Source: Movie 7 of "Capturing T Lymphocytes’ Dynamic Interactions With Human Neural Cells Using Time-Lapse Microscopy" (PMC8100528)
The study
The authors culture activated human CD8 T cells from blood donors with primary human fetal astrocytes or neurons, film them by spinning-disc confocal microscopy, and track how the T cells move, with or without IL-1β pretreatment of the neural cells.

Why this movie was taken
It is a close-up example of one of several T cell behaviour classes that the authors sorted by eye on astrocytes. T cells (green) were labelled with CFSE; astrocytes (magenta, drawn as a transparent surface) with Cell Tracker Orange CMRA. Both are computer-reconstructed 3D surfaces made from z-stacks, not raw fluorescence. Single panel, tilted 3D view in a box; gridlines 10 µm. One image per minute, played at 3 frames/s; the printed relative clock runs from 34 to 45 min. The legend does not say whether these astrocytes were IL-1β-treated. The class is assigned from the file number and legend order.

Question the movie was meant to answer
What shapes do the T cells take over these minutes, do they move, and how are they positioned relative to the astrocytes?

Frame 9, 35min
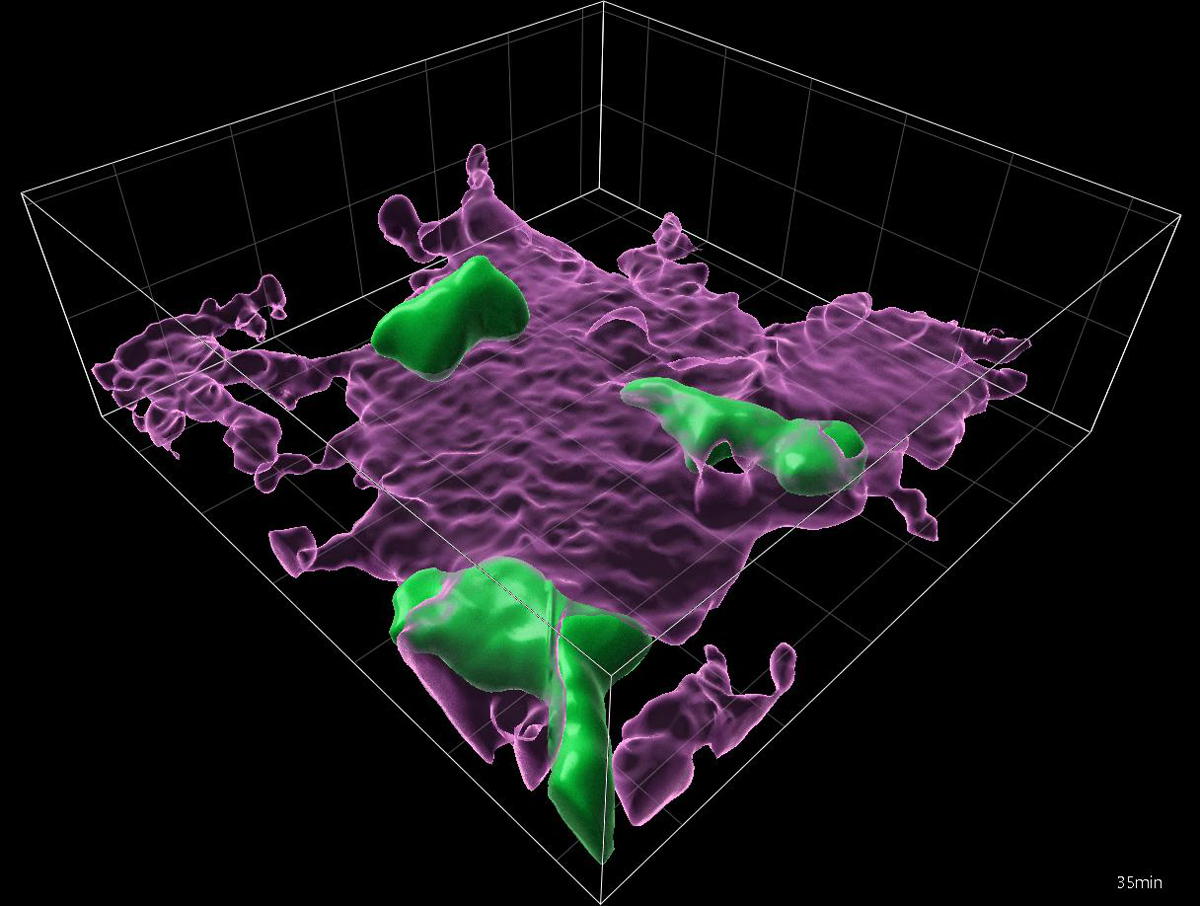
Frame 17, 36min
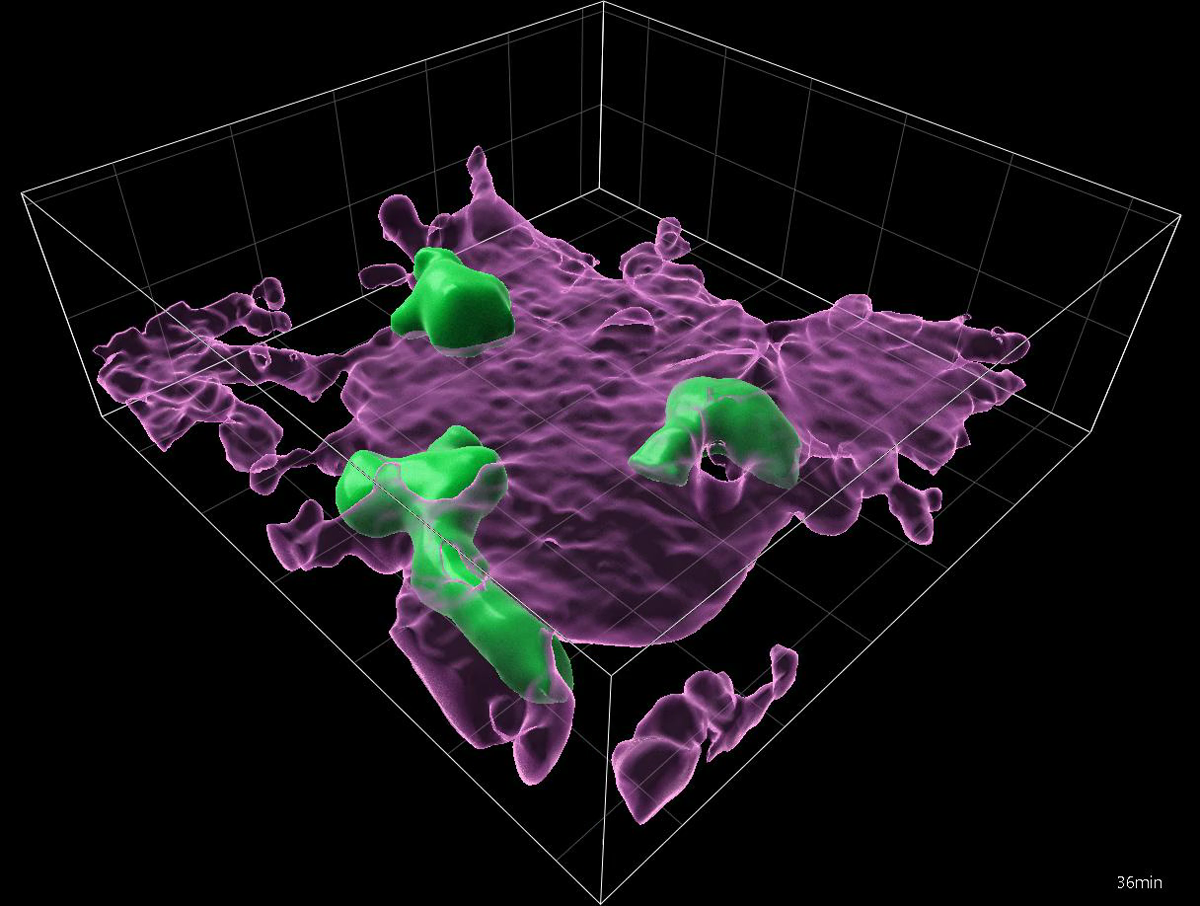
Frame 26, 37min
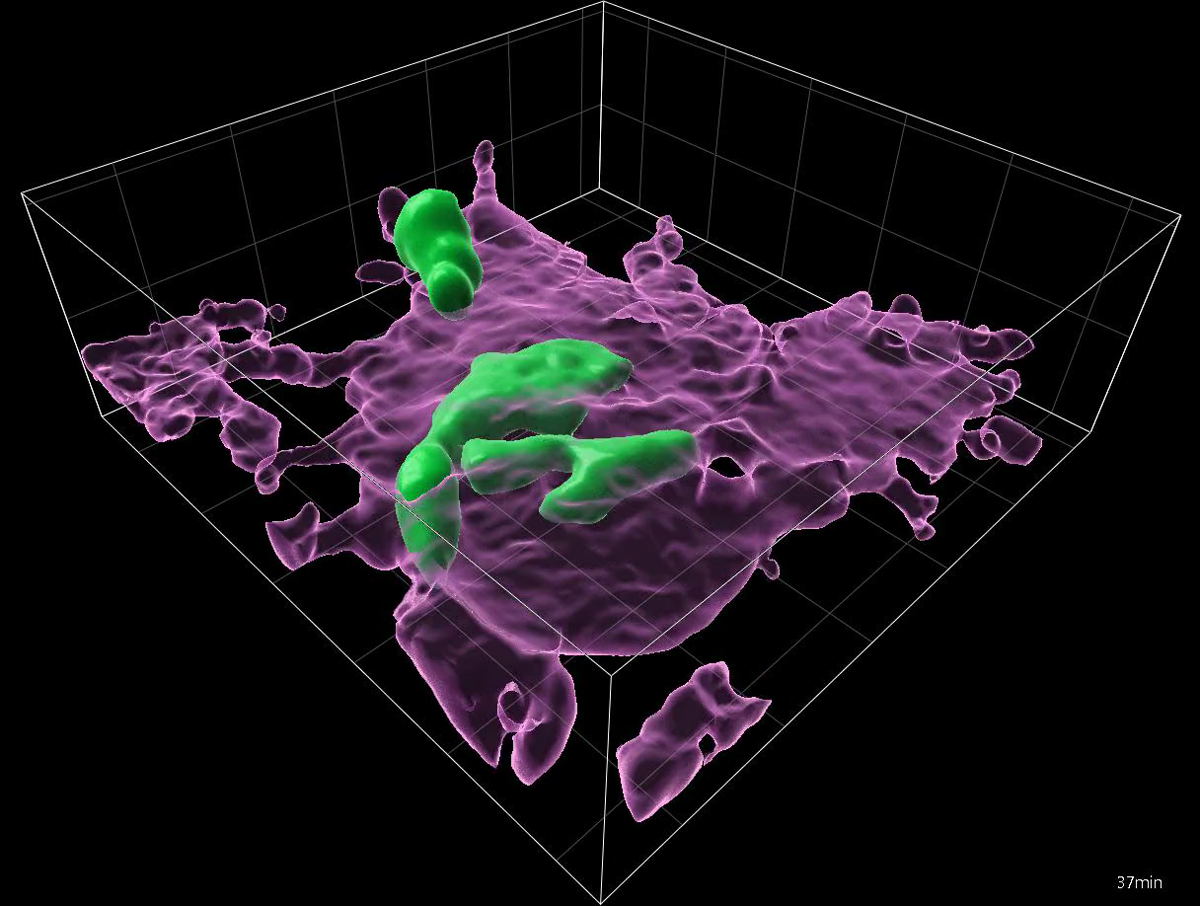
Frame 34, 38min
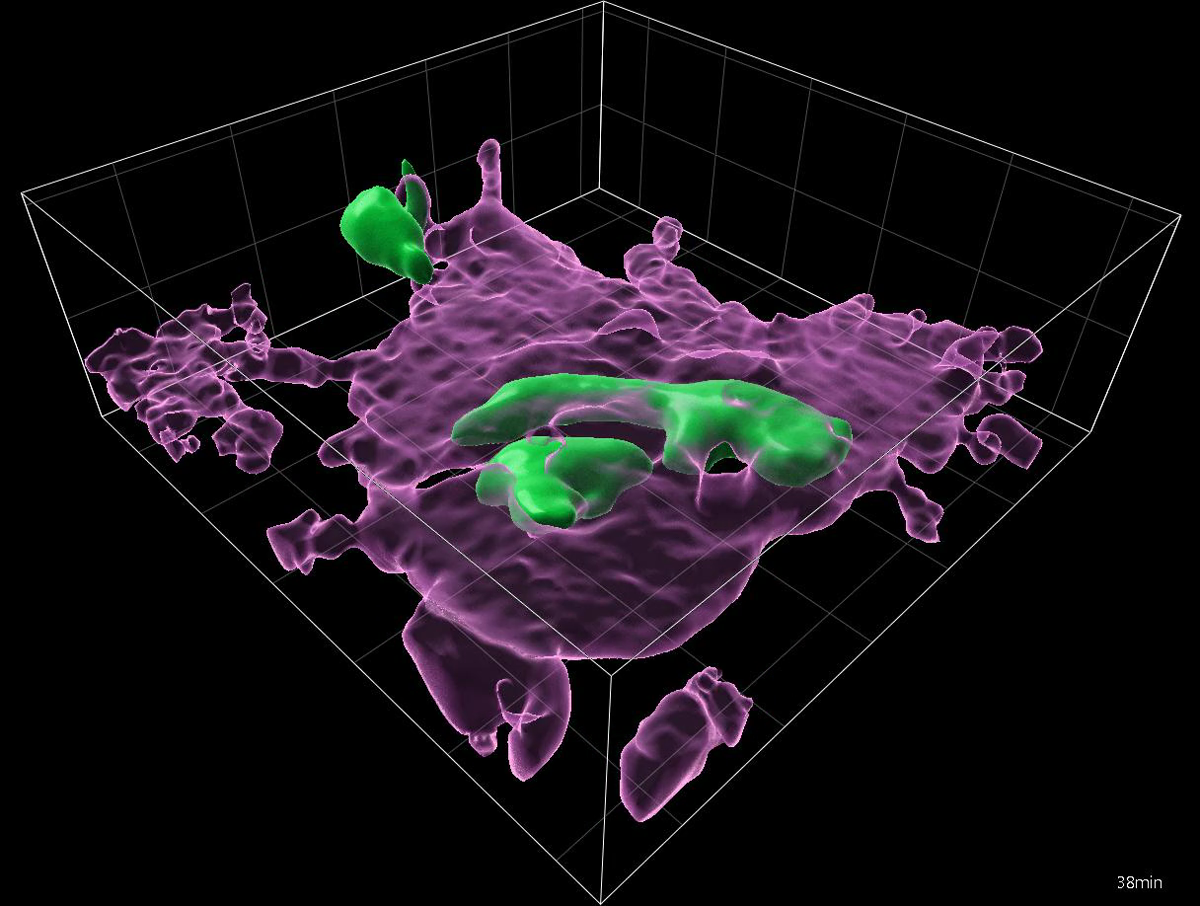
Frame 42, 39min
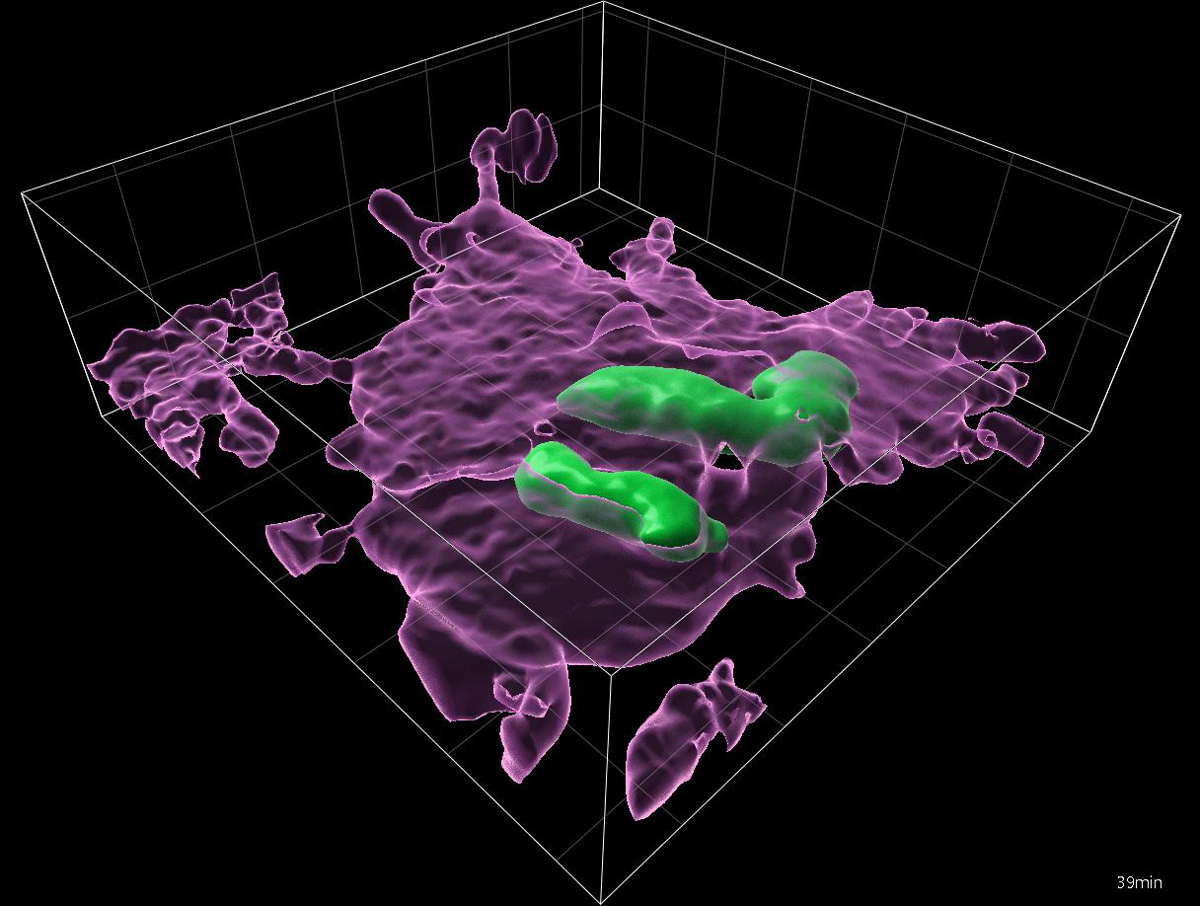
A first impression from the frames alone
T cells repeatedly gather at one pre-existing hole and bend around it. Seen: the hole is present without a T cell at 34 min. A T cell lies at or around it at 35, 36, 38, 39, 42, 43 and 44 min, an arm points toward it at 37 min, and it is empty at 40, 41 and 45 min. More than one T cell body probably visits. The cells arch, curl or place lobes around the rim, and at 42 min an astrocyte strap crosses the leading end there, yet the hole changes little. Inference: the hole could be a pore for changing sides, an adhesive or stiff rim, or a geometric obstacle that traps turning cells. Other work shows that migrating leukocytes probe for low-resistance openings. Two or three T cells in a small field could also produce this by chance.

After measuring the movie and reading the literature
T cells near astrocyte hole: no excess shown
T cells lie close to a lasting small hole in an astrocyte sheet in 7 of 12 images, which is no more than at many other spots on that sheet, although the hole sits in a notch of a single cell's outline in three images, a weak hint of bending around it.

What cannot be tested comes first. Whether a cell passes through the hole needs vertical sections, and whether the rim is stiff or adhesive needs stains; the film has neither. It shows one hole in one field, in 12 distinct images.

A T cell lies within about 3 µm of the hole in 7 of 12 images, at the minutes the reader listed. The authors' coloured arrows show at least two cells taking turns. So the closeness is real.

Is the hole special? The gathering test came out against it. About one sheet point in five does as well, 11-27% across edge-matching, perspective correction and the 3-6 µm radii, and at 2 µm the hole scores below average. Points about 12 µm away have a cell nearby in all 12 images. The comparison kindest to the idea, with places that also never get covered, still gives 5.5% (11% edge-matched). A planted cell in every empty image was flagged at only 2-5% at best, so a mild preference would be missed.

Bending fares somewhat better. I asked whether the hole lies in a notch of a cell's outline. It does in four images, but at 43 min two touching cells were merged, leaving three: 35, 36 and 38 min. The same cells' outlines predict 0.35-0.97 such cases among the 7-8 nearby images, nominal P 0.002-0.034. That goes against pure chance and I do not dismiss it. But the test followed the observation, two images are consecutive, cells near the hole are not more concave overall (P=0.21), and curved cells occur where there is no hole.

No cell is seen threading the hole in any of 12 images. Green seen through it fits a cell beneath the sheet, and the paper says scanning cells crawl over and under astrocytes. The hole's visible size varies with and without cells beside it, so thresholding may contribute.

The three other close-ups do not repeat it, but they contain other cell behaviours, so they are not fair tests. All six source figures were viewed; Fig 3A shows this field but no figure or passage read analyses the hole. Steering round obstacles is known, as are reused endothelial hotspots and pore choice.

Conclusion: gathering is best explained by long, fast cells crossing a small field (about 75%, inference). Bending around the hole as an obstacle remains a weak possibility (about 15%) that needs many holes and vertical sections.

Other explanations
1. Obstacle, gap or pinned rim that passing cells bend around, without attraction (about 15%). FOR: arch at 36 min, notches at 35 and 38 min; 3 of 7-8 against 0.35-0.97 expected. AGAINST: 2 or more cells but really 2 bouts; post hoc; solidity not different; curved cells also occur on hole-free sheet at 40-41 min; the hole is recognised only while uncovered, and magenta rim folds can mask green beside it.
2. Pore used to change sides (about 5%). FOR: green is visible through the opening at 35, 38, 39, 42, 43 and 44 min. AGAINST: no threading is seen in 12/12 images; a cell lying under the sheet gives the same view. One image per minute could miss a passage.
3. Attractive or adhesive rim (about 5%). AGAINST: occupancy tests; cells leave within 2-3 images; no rim readout.
Separate doubt, compatible with all: the hole may be a thin, dim astrocyte zone lost by thresholding. Its persistence argues against random noise, but its changing size does not exclude this.

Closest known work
Nearest for the bending: PMC10499897 (opened, passages): immune-like cells sense inward membrane curvature to get round obstacles. Same: motile cells shaping round a local feature. Differs: defined obstacles and Snx33 knockouts, not a hole in astrocytes.
Nearest for gathering: PMC9827561 (opened, passages): neutrophils reuse endothelial hotspots linked to ICAM-1, tested against random spots in 21 time lapses. Differs: actual excess over random; crossing is seen.
PMC12307229 (opened, passages): leukocytes choose among pre-existing pores by size, citing earlier work. Differs: confining pores traversed by the cell.
PMC8100528 (source, opened): same field, over/under crawling; no hole analysis.
PMC5321563 (search abstract only): lymphocytes crawl inside liver endothelium.
Left as new: only an untested possibility that astrocyte-sheet holes shape scanning T cells.

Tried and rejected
- Green-through-hole by colour: rejected, since it gave 74 px in the empty 34 min image; only the visual reading is kept.
- Zero direct coverage of the hole as evidence of avoidance: circular, because the hole was defined by dark pixels.
- First notch test placed the sheet's top notch score next to the hole (7/12 at 730,445). With gaps filled, the score within 20 px falls to 4-6 and is matched at 3-12% of points, so it is not taken as a hotspot.
- 43 min notch: two merged cells, excluded.
- Automatic hole listing includes gaps between fragments and missed the main hole in frames 1 and 59; qualitative use only.
- Box corners estimated by eye. P values are fractions of correlated sheet points, or treat successive images as independent; nominal only.

